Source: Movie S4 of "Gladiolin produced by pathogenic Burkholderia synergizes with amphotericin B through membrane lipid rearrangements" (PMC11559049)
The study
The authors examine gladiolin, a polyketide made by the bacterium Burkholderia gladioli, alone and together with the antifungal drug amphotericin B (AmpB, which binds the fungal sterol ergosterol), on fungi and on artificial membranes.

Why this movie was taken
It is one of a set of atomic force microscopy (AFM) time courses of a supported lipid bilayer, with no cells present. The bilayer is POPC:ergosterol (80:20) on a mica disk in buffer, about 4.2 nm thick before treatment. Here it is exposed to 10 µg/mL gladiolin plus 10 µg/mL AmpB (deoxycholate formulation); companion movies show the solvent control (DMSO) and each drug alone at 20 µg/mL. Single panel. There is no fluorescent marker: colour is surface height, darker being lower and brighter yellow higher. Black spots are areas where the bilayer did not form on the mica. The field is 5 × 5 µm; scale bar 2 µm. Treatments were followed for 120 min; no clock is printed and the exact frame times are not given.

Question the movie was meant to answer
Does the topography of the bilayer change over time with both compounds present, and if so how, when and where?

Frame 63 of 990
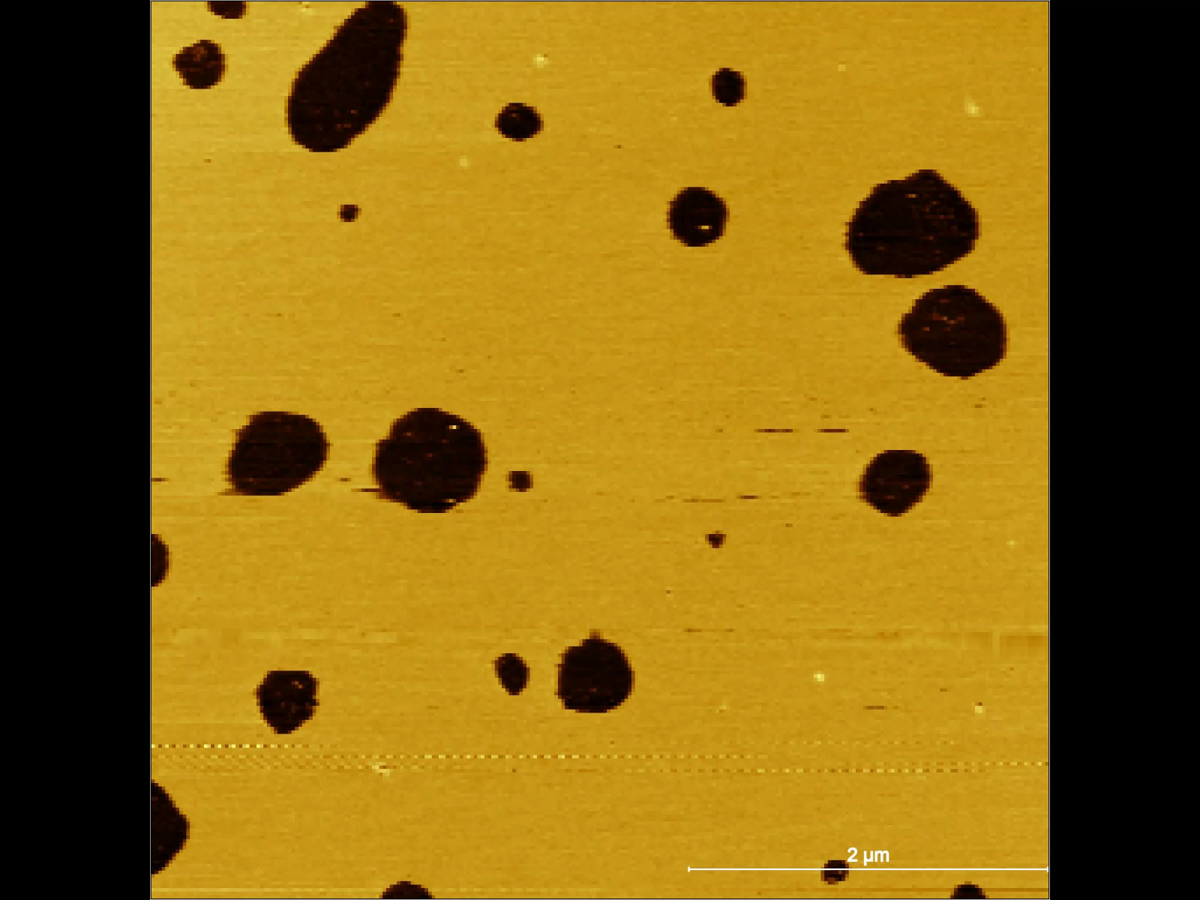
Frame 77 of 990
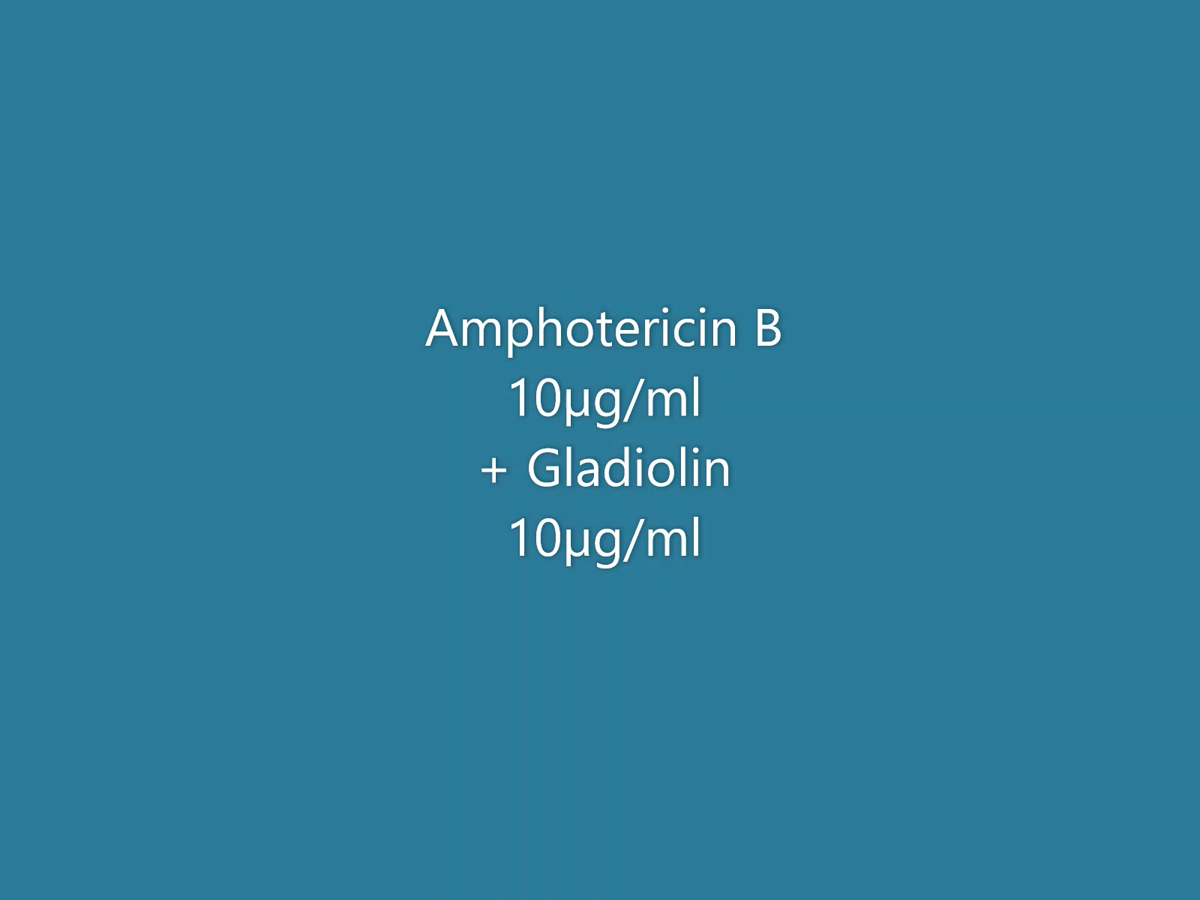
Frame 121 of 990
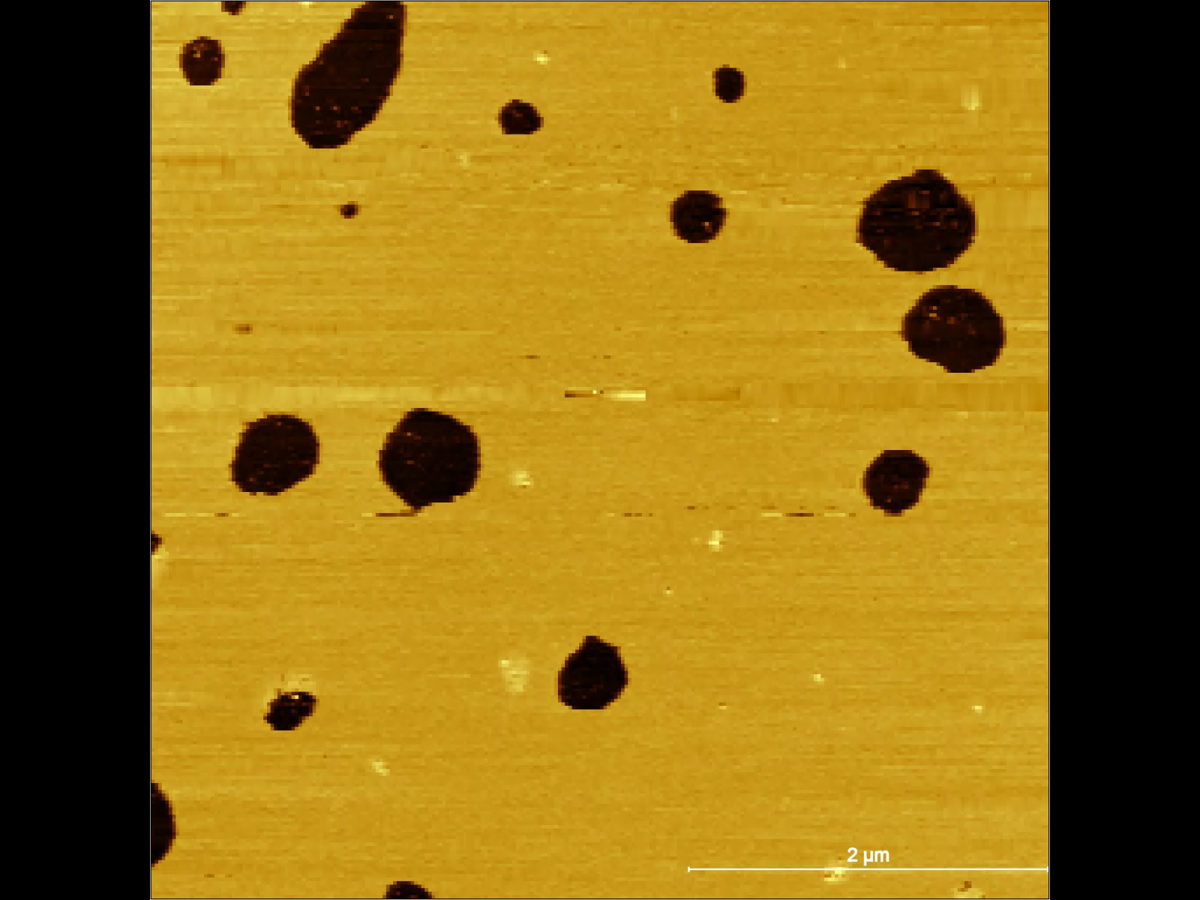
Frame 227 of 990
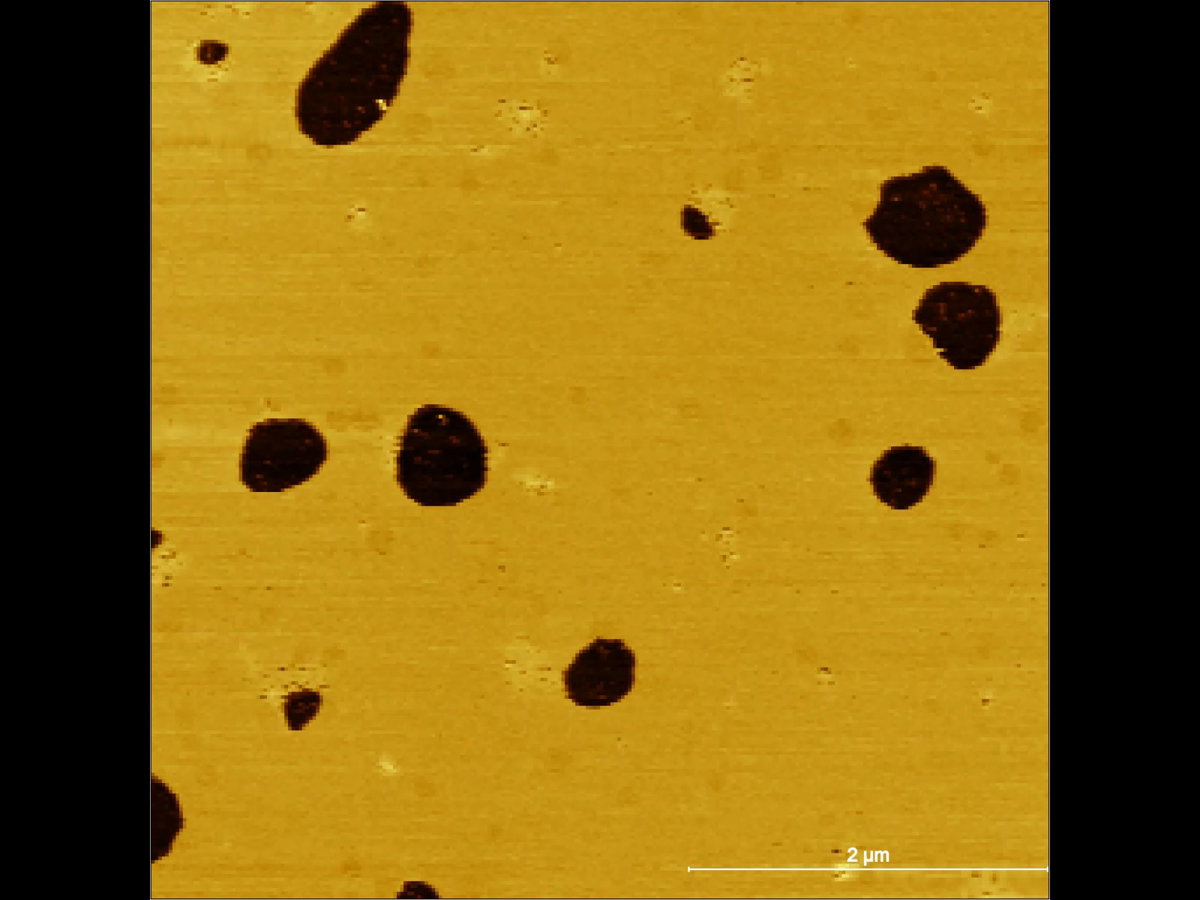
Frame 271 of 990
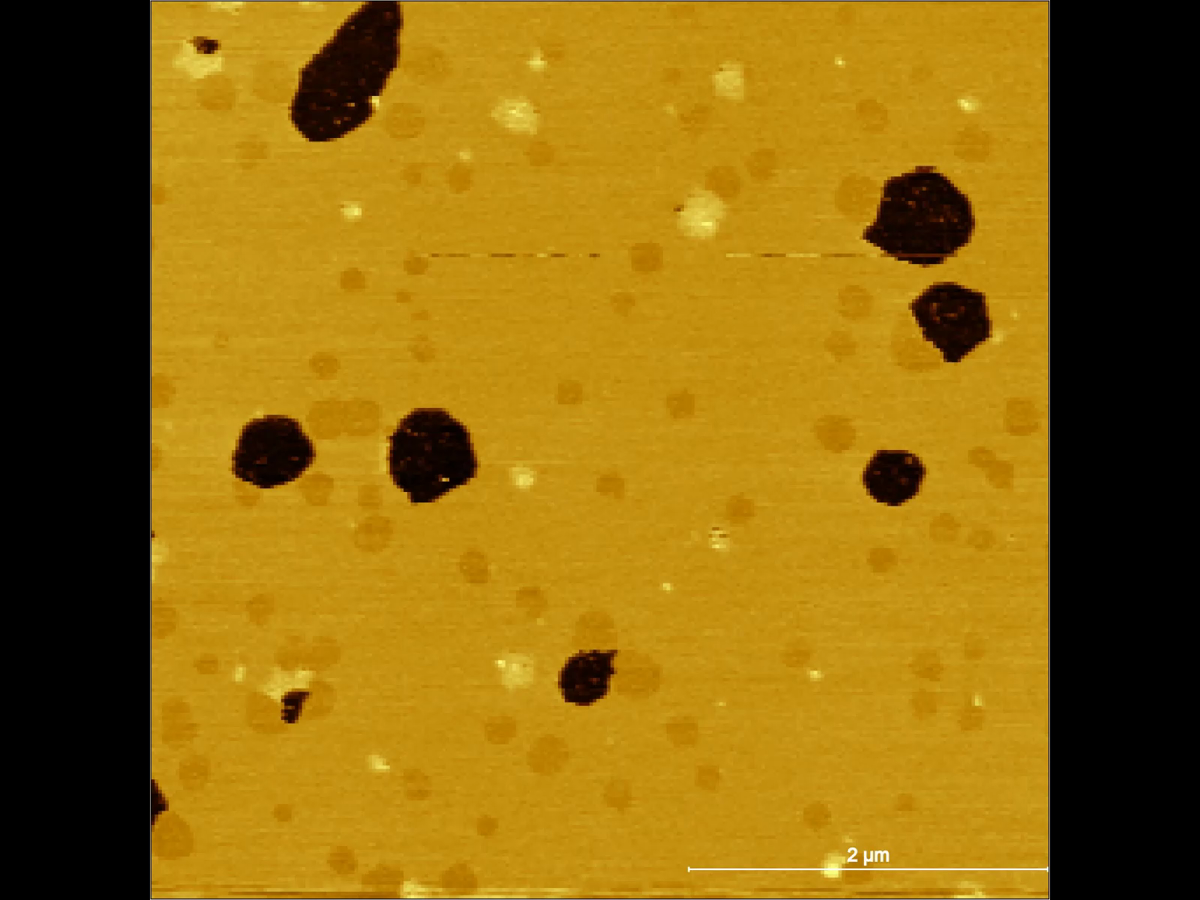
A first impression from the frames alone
Two gaps of similar size close by different routes, one by an abrupt raised fill and one slowly with ragged rims. Seen: the upper-middle gap changes little from 138 to 220. By 227 it is a small remnant beside a pitted raised patch, and by 247 a smooth raised disc occupies most of its former footprint. The lower right gap, only slightly larger at the start, is still open and compact at 302 and later shrinks to a ragged triangle next to low domains. Only the upper-middle gap of this pair shows an obvious bright particle inside at 55-63, before treatment. Established: free edges cost energy, so small size favours closure, but the size difference here is slight. Inference: material on the mica may set which closure route a gap takes, with membrane closing over it or a plug of drug, lipid or sterol forming there. The particle is not clearly visible from 138 to 220, so the link is tentative.

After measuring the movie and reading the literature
Small membrane gaps fill with raised drug-dependent patches
In one film per treatment, when amphotericin B was present the smaller holes in an artificial membrane filled with a raised patch while the larger ones stayed open and shrank; starting hole size separated the two outcomes, and bright specks inside the holes did not.

First, what the evidence does not do. There is one field per treatment, nobody seeded gaps with particles, and colour cannot say what the raised material is. The causal question the first reader asked, whether material on the mica sets the route, can only be tested here by association, and that test came out against it.

A supported bilayer always has places where it failed to form. The first reader compared two such gaps, and the contrast is real. The upper-middle gap holds near 2200 px for seven scans after drug, then loses most of its area and closes by frame 257 under a raised patch. The lower right gap never loses more than 10% in a scan and ends ragged.

Over the field, particle signal is the same in seven gaps that fill and seven that do not (AUC 0.51). Starting size separates them: nine of nine gaps up to 341 nm fill at least partly, none of seven from 359 nm up. This is a refuter the reader named. The pair chosen, 329 and 359 nm, straddles the divide. For four of the nine, the loss falls between the last scan before drug and the first after, so its speed is unknown.

Size is not a full account. With AmpB alone, five of five gaps up to 10,944 px fill or partly fill, roughly smallest first, and none of four larger ones do, but that divide is at a much larger size. In the main movie big gaps later shrink through the filling range without filling. Timing or membrane state must matter; which, is untested.

The more useful result is location. By scan, 71-87% of raised pixels in the main movie lie in former gaps that make up 12% of the area; with AmpB alone, 95%. A few patches lie elsewhere. DMSO and gladiolin movies give none by the same measure, although their gaps shrink too; the natamycin movies give one small spot between them. Raised filling was thus seen only in the two movies with AmpB, and gladiolin was not required.

The paper reports thickened areas with holes and reads the holes as pores; I found no mention that these areas form in gaps. The nearest precedent is a neutron study suggesting that AmpB may fill bilayer defects. What is left as new is seeing it happen, its dependence on gap size, and its absence in the controls. Whether any reported holes are unfilled remnants is a possibility only, and late images in Fig. S4A may argue against it. A gap-free bilayer and force mapping of patches would decide.

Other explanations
A. Mica particle seeds the fill (first reader; about 8%). For: the upper-middle gap has the highest particle score (53) of 14. Against: AUC 0.51; first raised area centres at (207, 557) and final lump at (236, 547), not on the particle at (228, 557), though all within about 120 nm. The decisive test, seeding gaps with particles, cannot be run here; a local effect in this one gap is not excluded.
B. Line-tension healing with no drug material (about 12%). For: small gaps go first; undrugged gaps also shrink (one from 7443 to 931 px, most gladiolin gaps by 40-75%). Against: no raised patch in those movies. Healing could still set which gaps can be filled.
C. Tip or scan artefact, or swept debris (about 5%). For: streaks and bad lines. Against: patches persist for more than 30 scans, only with AmpB.
D. Folded or stacked bilayer (about 5%). Against: paper gives about 1-1.6 nm excess, below a second 4.2 nm bilayer. Not force-mapped.

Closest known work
Nearest: PMC7762259 (opened): neutron reflectometry of POPC-ergosterol bilayers; after AmpB the water fraction was removed, 'which suggests that some of the pre-existing defects were filled by AmB or the bilayer expanded'. Same drug, lipid and idea. Left as new: direct images of the filling, raised height, dependence on gap size, and its absence without AmpB.
PMC11559049 (source; opened): same raised porous patches, not tied to gaps in the passages read.
PMC12735085 (opened): Pep-1 accumulates at free edges and hole rims, rims 0.9-1.0 nm high; similar edge preference and height, but it enlarges holes.
PMC5589915 (opened): antifungal amphidinol 3 gives a thicker phase (5.5 against 4.7 nm) with about 10 nm pores in sterol bilayers; no gap location.
PMC11089563 (search abstract only): AmpB clusters in PC-ergosterol monolayers.

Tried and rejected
Particle as predictor: rejected (AUC 0.51). Universal size threshold: rejected. First overlap test: row flattening made false raised bands, even before drug and at 961 (only 37% in gaps there); replaced by local-background version, which was not rerun for scans after 335. Pits inside raised patches: unusable because gap rims and streak rows contaminate the count. The smallest AmpB-alone gap was checked as a possible counterexample (flat closure) and instead became a raised spot by 351. Natamycin alone gained one 144-px raised spot; natamycin+gladiolin none. Colours were not converted to height.

